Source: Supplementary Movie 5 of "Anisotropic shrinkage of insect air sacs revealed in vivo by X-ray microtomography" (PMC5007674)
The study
The authors use fast synchrotron X-ray phase contrast microtomography to follow the 3D shape of the air-filled respiratory system in one live, mature bell cricket (Meloimorpha japonica), held in a ventilated plastic container at room temperature in normal oxygen. No genetic or drug treatment.

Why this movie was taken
It is one of four renderings of the same time series seen from different angles (0, 90, 180 and 270 degrees); this one is the 270-degree view. It shows a single panel: tracheal structures of the head and prothorax, separated from other tissue by pixel value and shown as a yellow-orange 3D rendering on a blue-grey background. The colour is a display choice, not a fluorescent marker. The red arrow points to the air sac, an enlarged, flexible trachea. One 3D data set was acquired every 0.5 s; the movie covers 13 s to 38 s of a 75 s experiment, with 1 s of movie equal to 5 s of real time. About 50 of the 120 frames are distinct. No clock or scale bar is printed.

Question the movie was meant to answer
Do the air sac and the other tracheal tubes change shape during respiration, and if so where, when and how?

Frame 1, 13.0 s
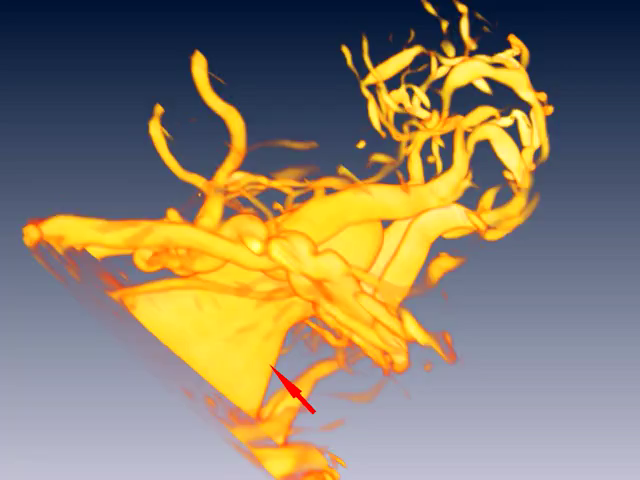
The cricket carries oxygen as gas directly to its tissues, through tracheae that enter at the spiracles and branch into tracheoles too fine to see here. An epithelium builds each trachea and lines it with cuticle. Spiral cuticular ridges, the taenidia, usually hold tubes open, whereas in insect air sacs they are generally reduced or absent, so the wall can fold. In other insects, body-wall muscles raise haemolymph pressure and squeeze such sacs like bellows, while spiracle valves help direct the flow. The rendering shows only the gas-filled lumen, so muscle, haemolymph and valves must be inferred from how its shape changes.

At this moment the air sac is well filled: it forms a broad, smooth sheet that fans out from the prothoracic trunks, with no visible crease or dent. Its straight far edge is probably the limit of the imaged volume rather than its true end. Thick trunks run from the prothorax into the head, where they split into a dense, curving network, probably serving the brain, eyes and mouthparts; these too look open and rounded. One time point cannot tell whether the sac is at peak inflation or at rest. The coming frames test whether it collapses and refills, and whether the tubes deform with it.

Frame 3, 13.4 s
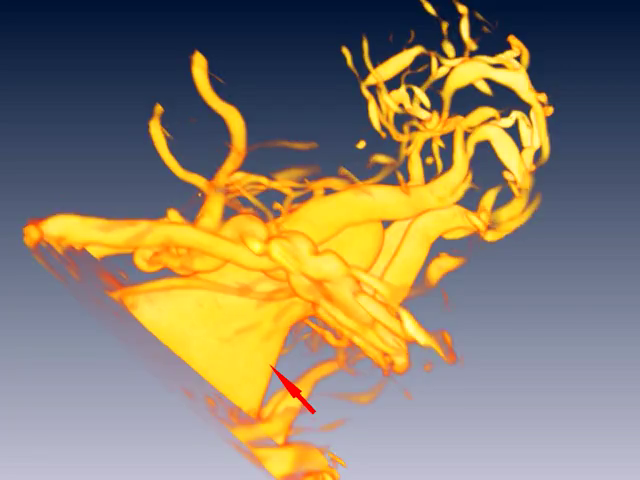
The cricket's air sac may be starting to expand. Just behind the corner where it passes under the bundle of prothoracic tubes, its free edge stands very slightly further out than at 13.0 s, while the corner itself and the broad face are almost unchanged. The prothoracic trunks and head loops keep their calibre.

A soft wall moving outward while ridge-braced tubes stay put is what gas entering this part of the sac, or a small fall in the haemolymph pressure around it, would produce. The step is too small to trust from one sample. The tube bundle beside the sac and the junction at the front of the lower head trunk also look rearranged: a bead-like lobe appears beside the short oblique branch and the base of the curved branch fades. No tube narrows there, so those differences could simply separate two reconstructions.

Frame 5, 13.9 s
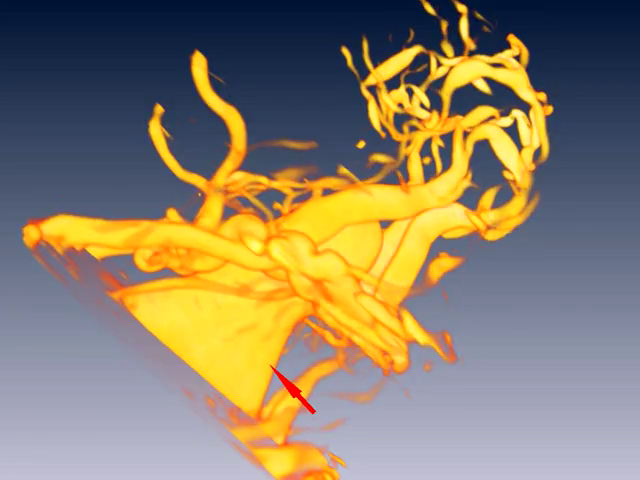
The cricket's air sac expands at its corner within about half a second. The corner beside the prothoracic tubes moves outward by roughly a quarter of the width of the lower head trunk, and the free edge behind it follows by much less, so the edge now runs almost straight into the tube bundle and the notch between them shrinks.

The trunks and head loops keep their calibre, so only the compliant wall yields. Gas has probably moved into this part of the sac, either drawn in as muscles relax and haemolymph pressure falls, or pushed from another part of the sac hidden behind the tubes; the lumen alone cannot separate these. The speed suggests muscle rather than slow gas exchange. At the front of the lower head trunk the junction has gone back to its 13.0 s form, so its change at 13.4 s did not develop with the sac.

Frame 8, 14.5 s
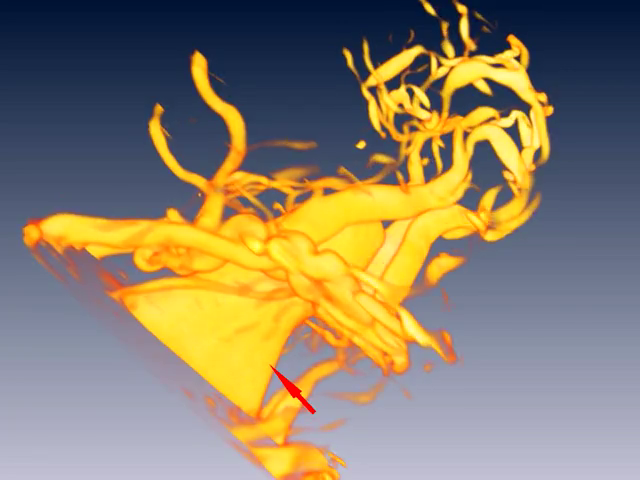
The cricket's air sac holds most of its expansion for another half second. Its corner still fills much of the notch beside the prothoracic tubes, and the free edge behind it stays further out than at 13.0 s. The change at 13.9 s was therefore not a one-sample flicker, and whatever let gas into this part of the sac still acts.

The head trunks and large loops keep their calibre, so the stiff tubes do not share the expansion. At the junction in front of the lower head trunk, the bead-like lobe and faded branch base seen at 13.4 s are back, and the overlap within the tube bundle has also returned to its 13.4 s form. These switches ignore the sustained swelling of the sac, so they look more like differences between scans than pressure or neck muscle acting on the tubes.

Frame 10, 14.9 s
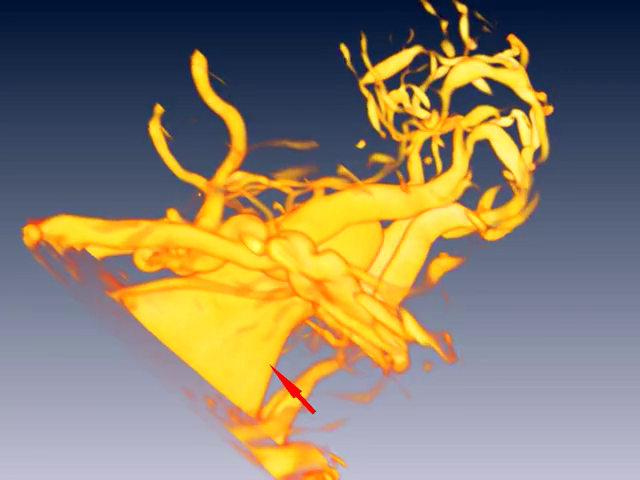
The cricket's air sac remains expanded at its corner, about a second after it swelled, although the free edge behind the corner has begun to ease back. The two parts of the wall are thus not moving as one: the corner stays full while its neighbour relaxes, perhaps because gas is shifting along the sac rather than simply entering or leaving it.

Both thick head trunks and the large loops keep their calibre. The fine head tracheae, the junction in front of the lower trunk and the overlap of the prothoracic tubes look as they did at 13.0 and 13.9 s, and differ from 13.4 and 14.5 s. Alternation from one sample to the next, with almost no net shift, probably reflects successive scans, though a movement cycling near once a second would look the same at this sampling rate.

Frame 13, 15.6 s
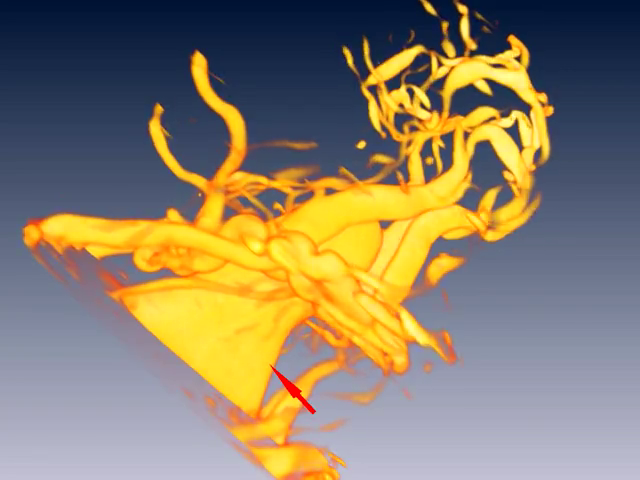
The cricket's air sac starts to give back its expansion. The free edge behind the corner returns to about its 13.0 s position, and the corner, still full, begins to withdraw from the notch beside the prothoracic tubes. The swelling has lasted about a second and a half, which fits a pulse of muscle-driven pressure change better than a change of posture that is held.

The wide head trunks keep their calibre, so the gas path to the head stays open whatever the sac does. The fine head tracheae and the junction in front of the lower trunk switch again to their 13.4 and 14.5 s form, with the lobe visible and the branch base faded. Since this alternation continues while the sac goes from swelling to withdrawal, it carries no sign of the sac's own cycle.

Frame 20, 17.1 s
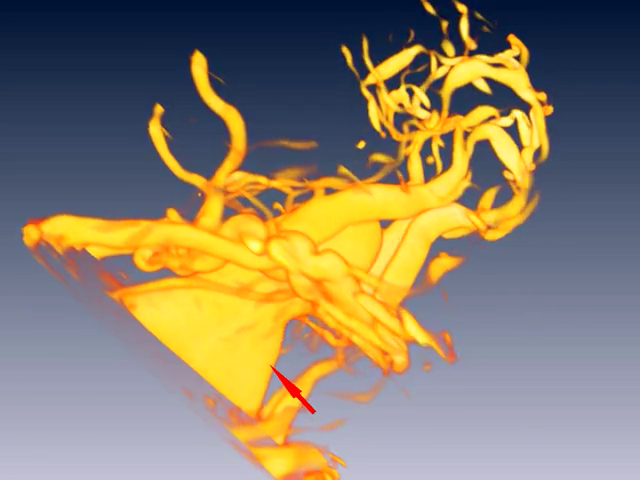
The cricket's air sac is compressed at its corner. Between 15.6 and 17.1 s the corner withdraws by about a third of the width of the lower head trunk, passing its 13.0 s position at 16.0 s and opening a clear, rounded notch beside the prothoracic tubes. Most of this happens in two samples, about a second.

The free edge further back hardly moves, and the trunks and head loops keep their calibre. A dent confined to the most flexible wall is what a rise in haemolymph pressure, or muscle pressing locally on the sac, would give, while ridge-braced tubes resist. Expansion followed by compression within about three seconds makes ventilation of this sac likely, although the display shows neither the muscles nor the airflow. The amount of gas expelled is probably small, because the broad face stays filled.

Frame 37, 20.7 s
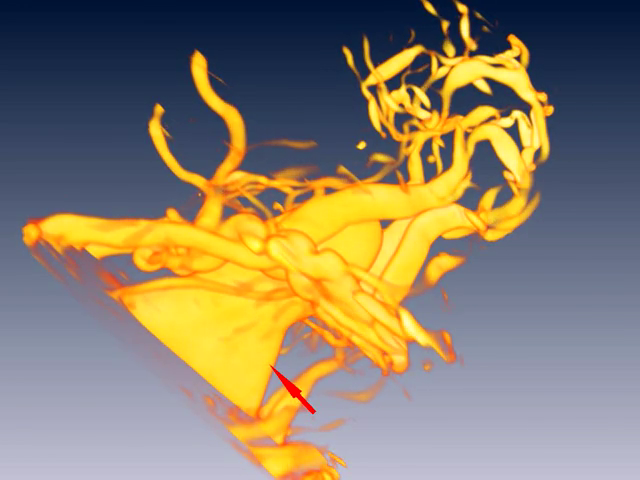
The cricket's air sac holds its compressed shape and then refills. The corner creeps slightly further in after 17.1 s, is deepest at about 18-19 s, and from 19.6 s moves outward again, so that by 20.7 s much of the notch beside the prothoracic tubes has closed. The free edge looks straighter at 20.7 s because its recessed corner is filling, not because the sac is being squeezed.

Compression held for about three seconds and then released suggests sustained muscle tone that relaxes, letting haemolymph pressure fall and the elastic wall spring back. A local muscle pressing on the sac would do the same. The refilling takes longer than a single sample, as a gradual return of gas would. Head trunks keep their calibre throughout, so only the soft wall follows this cycle.

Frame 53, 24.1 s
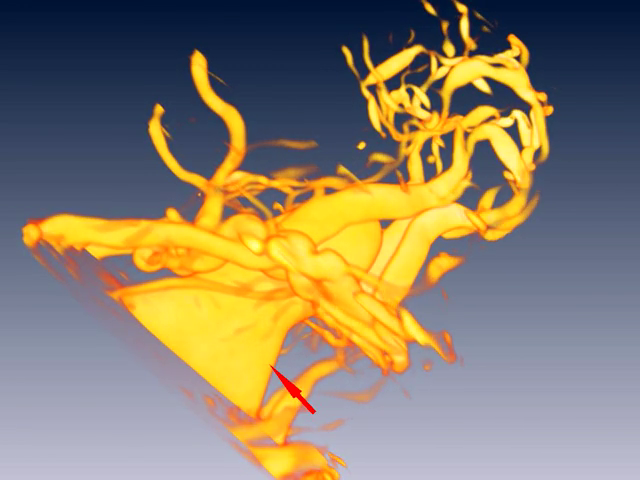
The cricket's air sac goes on refilling, more slowly. Its corner edges outward until about 23.3 s and then holds, so the notch beside the prothoracic tubes becomes shallow and the free edge runs smoothly into the bundle. It does not spread as far as it did around 14 s.

A return that slows as it nears a plateau fits an elastic wall relaxing against falling haemolymph pressure, with gas flowing in from the connected tracheae; whether the spiracles are open cannot be told. The sac has now gone from full to compressed to full in about nine seconds, slow enough to be resolved well at this sampling rate.

The head trunks keep their calibre. The tube bundle and the junction in front of the lower trunk still switch between the same two forms from sample to sample, with no trend matching the slow refilling.

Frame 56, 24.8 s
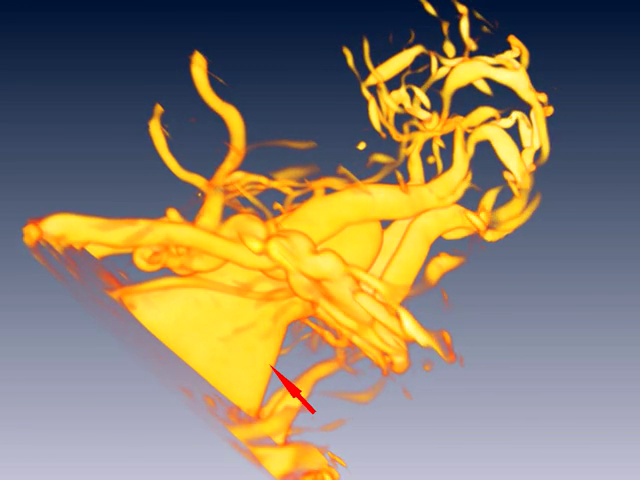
The cricket's air sac is compressed again at its corner. After a plateau up to 24.1 s, the corner withdraws within one sample by about a sixth of the width of the lower head trunk, and the notch beside the prothoracic tubes reopens. The rest of the free edge and the broad face barely change.

So abrupt an inward step after a slow refilling fits muscle contracting and pressing haemolymph against the softest wall, although contraction itself is not visible. It starts about nine seconds after the previous withdrawal, which suggests a repeating cycle.

At the front of the lower head trunk the oblique branch again shows its lobe and the curved branch base is faded. That form has alternated with the intact one since the start, including while the sac stood still, so it is not evidence for this stroke. The trunk keeps its calibre.

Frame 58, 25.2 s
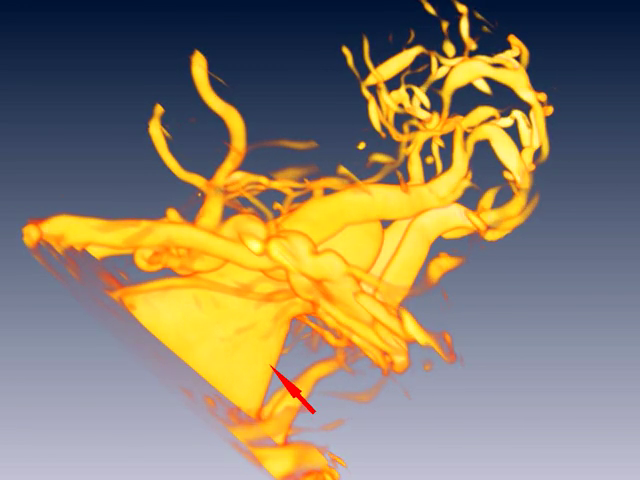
The cricket's air sac bulges in one place while it is dented next to it. The free edge behind the corner moves outward along much of its length, but the corner itself stays recessed, so the sac now ends in a sharp shoulder beside the prothoracic tubes.

A uniform squeeze would push both inward. Opposite movements suggest that pressure falls unevenly along the sac and that gas is displaced within it, probably from the front part hidden behind the tubes toward the wider part behind. The edge last stood this far out at about 13.9 s, some eleven seconds earlier, so this brief bulge may have its own, slower beat than the corner's refilling and compression.

The head trunks and loops do not widen or narrow with it. The head junction has returned to its intact form, as it does in most alternate samples.

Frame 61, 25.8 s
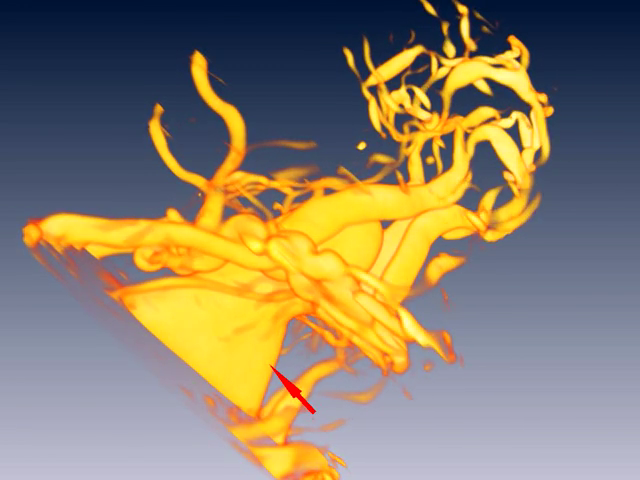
The cricket's air sac loses most of its brief bulge while its corner is pressed further in. The free edge behind the corner drops back toward its earlier position, and the notch beside the prothoracic tubes deepens. The bulge was thus largely confined to one sample, but the compression at the corner, which began at 24.8 s, continues.

This probably means two actions on the same soft sac: a short pulse that displaces gas along it, and a slower rise in pressure around its corner. Both could come from different muscles, which the rendering cannot show.

The wide trunks keep their calibre. The lobe beside the oblique branch and the faded branch base are back, and the tube bundle is in its more divided form. These keep to their sample-by-sample alternation and show no step that belongs to the stroke.

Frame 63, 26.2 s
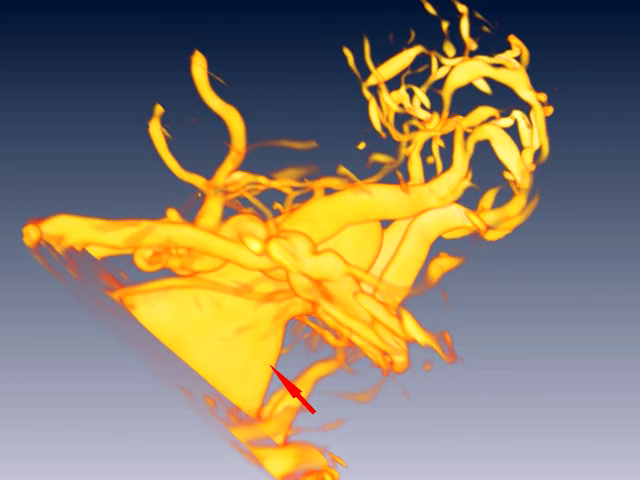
The cricket's air sac is still being compressed at its corner, but more slowly. The notch beside the prothoracic tubes deepens slightly again, and the free edge behind it has almost settled to where it stood before the bulge at 25.2 s. The broad face stays filled, so the sac is dented, not emptied.

The slowing withdrawal suggests that the pressure on this wall is levelling off, or that the wall stiffens as it folds inward. Haemolymph pressure and direct muscle contact remain equally possible causes.

The head trunks and large loops hold their calibre, so gas can still diffuse to the head during the compression. The junction in front of the lower trunk is in its intact form again; a lumen that vanishes and returns at alternate samples has probably not been pinched.

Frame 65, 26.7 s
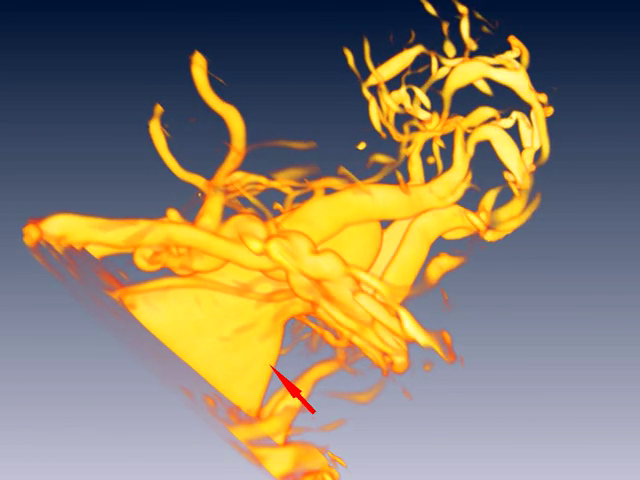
The cricket's air sac reaches about its deepest compression in this cycle. Its corner has moved in a little more, leaving a rounded notch beside the prothoracic tubes as deep as at 18-19 s. The return to the same limit suggests either that muscle pressure peaks at a similar level each time, or that the wall meets something stiffer and stops.

The free edge further back is steady, so the deformation is local to the narrowing where the sac passes under the tubes. If haemolymph pressure rises everywhere, that narrowing must be the most compliant part; if only a local muscle presses there, the wall need not be softer.

The tubes in the bundle are in their more divided form and the head junction shows its lobe, as in most alternate samples, but neither narrows progressively. The braced trunks do not share the dent.

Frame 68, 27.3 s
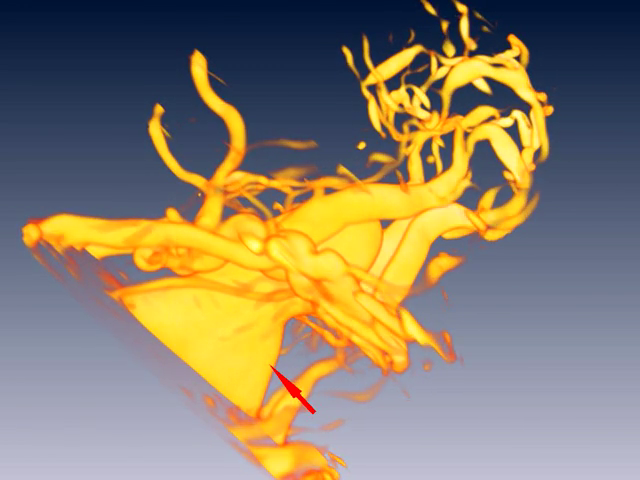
The cricket's air sac holds its compressed shape. The recess at its corner is as deep as at 26.7 s, and the free edge behind it stays put, so the inward movement that began at 24.8 s has reached a plateau. A held dent implies that whatever presses on the wall, raised haemolymph pressure or a contracted muscle, is being maintained rather than delivered as a brief tap.

Both head trunks and the large loops keep their calibre, so the route for oxygen to the head is not narrowed while the sac is compressed.

The junction in front of the lower trunk is intact again and the tube bundle more merged. The bundle has alternated between two forms at every sample since the start, through expansion, compression and plateau alike. That points to successive scans rather than to a breathing movement, although a movement locked near once a second cannot be strictly excluded.

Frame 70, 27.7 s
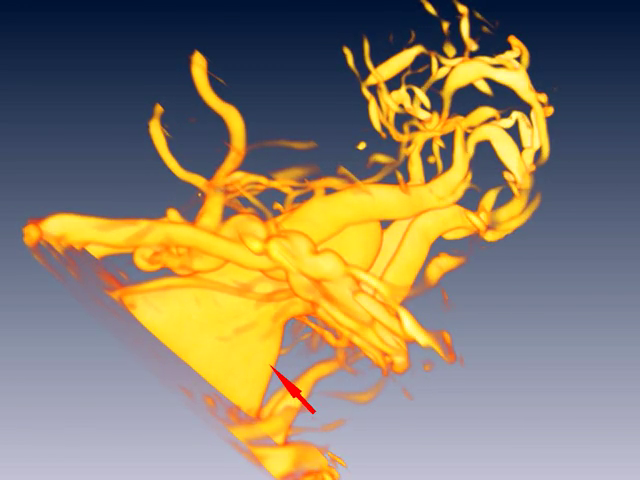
The cricket's air sac remains compressed at its corner, with no deepening and no release. The rounded notch beside the prothoracic tubes has now been near its full depth for about a second. As at 18-19 s, the wall waits in its inward position before refilling, so the cycle has a held phase and is not a simple to-and-fro.

The two deepest dents are about nine seconds apart. That is slow for a single muscle twitch and fits a repeated ventilatory cycle, though no gas flow or spiracle movement is visible to confirm it.

The braced head trunks keep their calibre. The lobe beside the oblique branch and the faded base of the curved branch return, and the bundle is in its more divided form, as alternation predicts. The exact repetition of the same two forms favours scan differences over mouthpart muscle.

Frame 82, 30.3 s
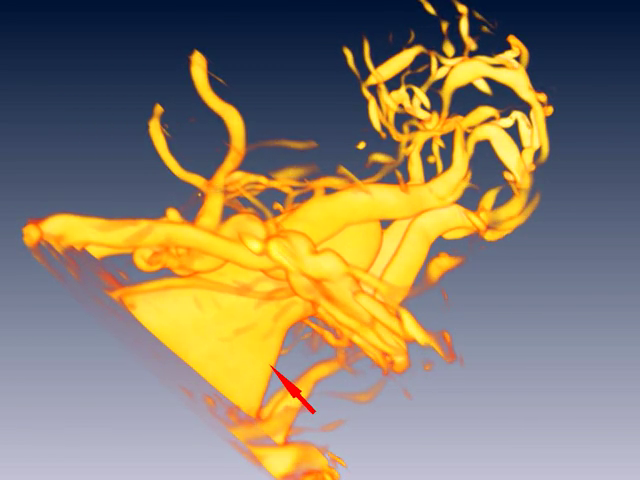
The cricket's air sac is released and refills. Its corner stays recessed until about 28.4 s and then moves outward over the following second and a half, so that by 30.3 s most of the notch beside the prothoracic tubes has closed. The free edge looks straighter because its corner is fuller.

This repeats the refilling seen around 20 s, about nine seconds earlier, with the same gradual course. Pressing muscles probably relax, haemolymph pressure falls, and the elastic wall recoils as gas returns. The braced tubes show no matching change in calibre, so the soft sac wall bears this part of the cycle.

The head junction and tube bundle keep switching between their two forms, with the branch base faded at 30.3 s. This flicker neither speeds up nor stops as the sac refills, so it does not follow the sac's cycle.

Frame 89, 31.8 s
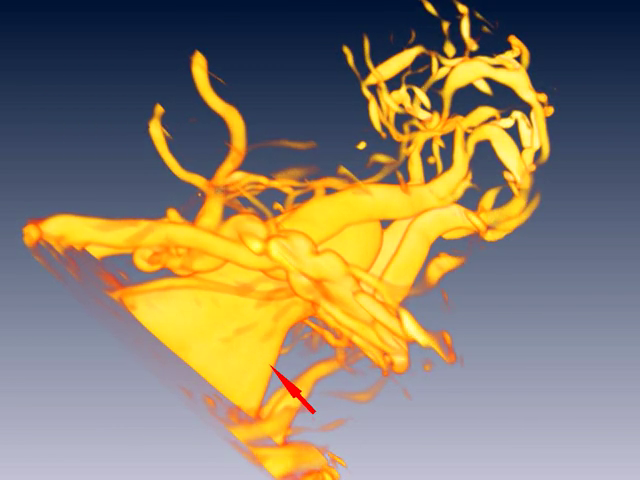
The cricket's air sac continues to fill, now slowly. From 30.3 to 31.8 s its corner creeps outward and the notch beside the prothoracic tubes becomes shallower, close to the plateau it reached at 23-24 s. The broad face and the rest of the free edge stay steady.

The slowing return again resembles elastic recoil toward a resting shape, with little pressure difference left across the wall. Reaching nearly the same fullness in two cycles suggests that this is the sac's relaxed state, and that the larger swelling around 14 s needed an extra push of gas from elsewhere.

The head trunks keep their calibre, leaving the gas path to the head open. In the head junction the base of the curved branch is still faded in alternate samples, and the bundle beside the sac still merges and divides in step with the scans. Neither follows the slow filling.

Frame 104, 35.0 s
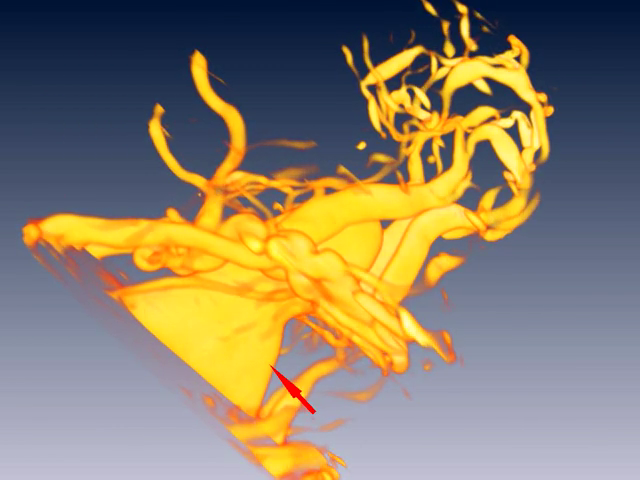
The cricket's air sac is compressed for a third time. It stays full until about 33.5 s, then its corner withdraws over the next second and a half by more than a fifth of the width of the lower head trunk, and by 35.0 s the notch beside the prothoracic tubes is nearly as deep as in the earlier cycles. The free edge looks bowed at 35.0 s because its corner is drawn in beside it, not because the sac has refilled.

The withdrawals began at about 15.6, 24.1 and 33.5 s, so compression recurs roughly every nine seconds. That regularity makes chance posture changes unlikely and fits rhythmic ventilation driven by muscle, probably through haemolymph pressure.

The trunks and head loops again keep their calibre. The soft wall takes up the pressure while the stiffer tubes keep gas moving by diffusion.

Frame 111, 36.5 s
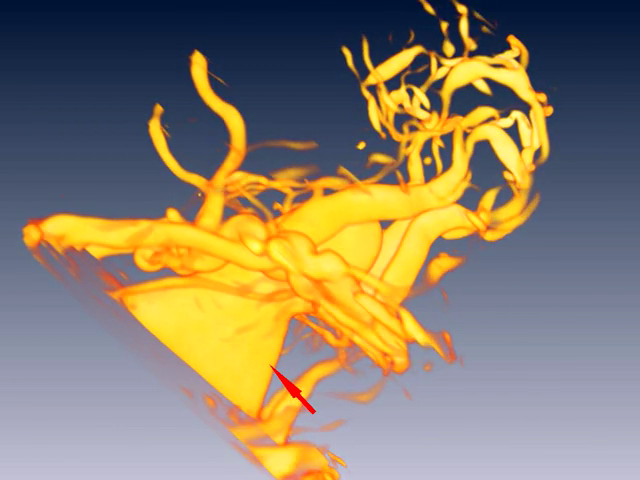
The cricket's air sac reaches its deepest dent at 35.4 s and then bulges. At 36.1 s the free edge moves outward along much of its length behind the corner, while the corner itself recovers only part of the way, again leaving a sharp shoulder beside the prothoracic tubes. By 36.5 s this shape largely persists.

The same combination, a bulging edge beside a recessed corner, appeared at 25.2 s, and an outward edge at 13.9 s. The three pulses are about eleven seconds apart, longer than the nine-second cycle of the corner, so the two movements drift relative to each other. Probably a front part of the sac, hidden behind the tubes, is squeezed briefly and sends gas back into the wider part, while a separate, slower compression acts at the narrowing.

The head trunks keep their calibre, as expected if only the flexible wall takes part.

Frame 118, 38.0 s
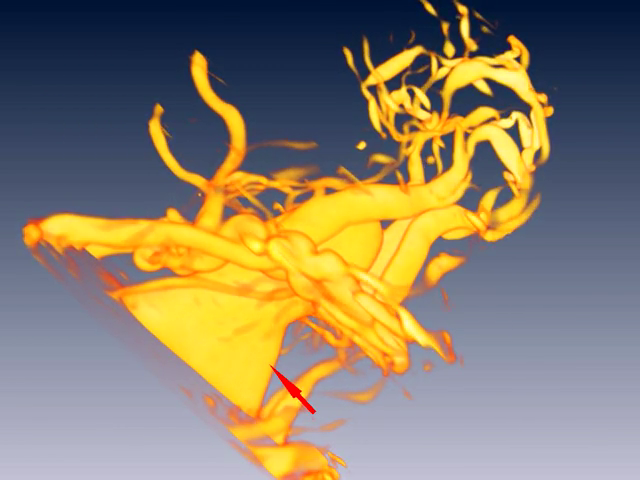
The cricket's air sac ends the sequence partly compressed. The bulge of its free edge subsides between 36.5 and 37.6 s, starting near the middle of the edge, while the corner stays recessed and moves slightly outward only by 38.0 s. Whether this begins another refilling cannot be told before the record stops.

The bulge lasts longer than at 25.2 s, fading over about a second and a half, so the brief pulses vary in length although their interval is similar. The stiff trunks and head loops keep their calibre to the end, which confines the respiratory movement seen here to the sac.

The lobe beside the oblique branch is back at 38.0 s, in the form it has shown repeatedly since 13.4 s, so it adds nothing about pressure. Depth toward the viewer is hidden, so the true volume moved could be larger or smaller than the outline suggests.

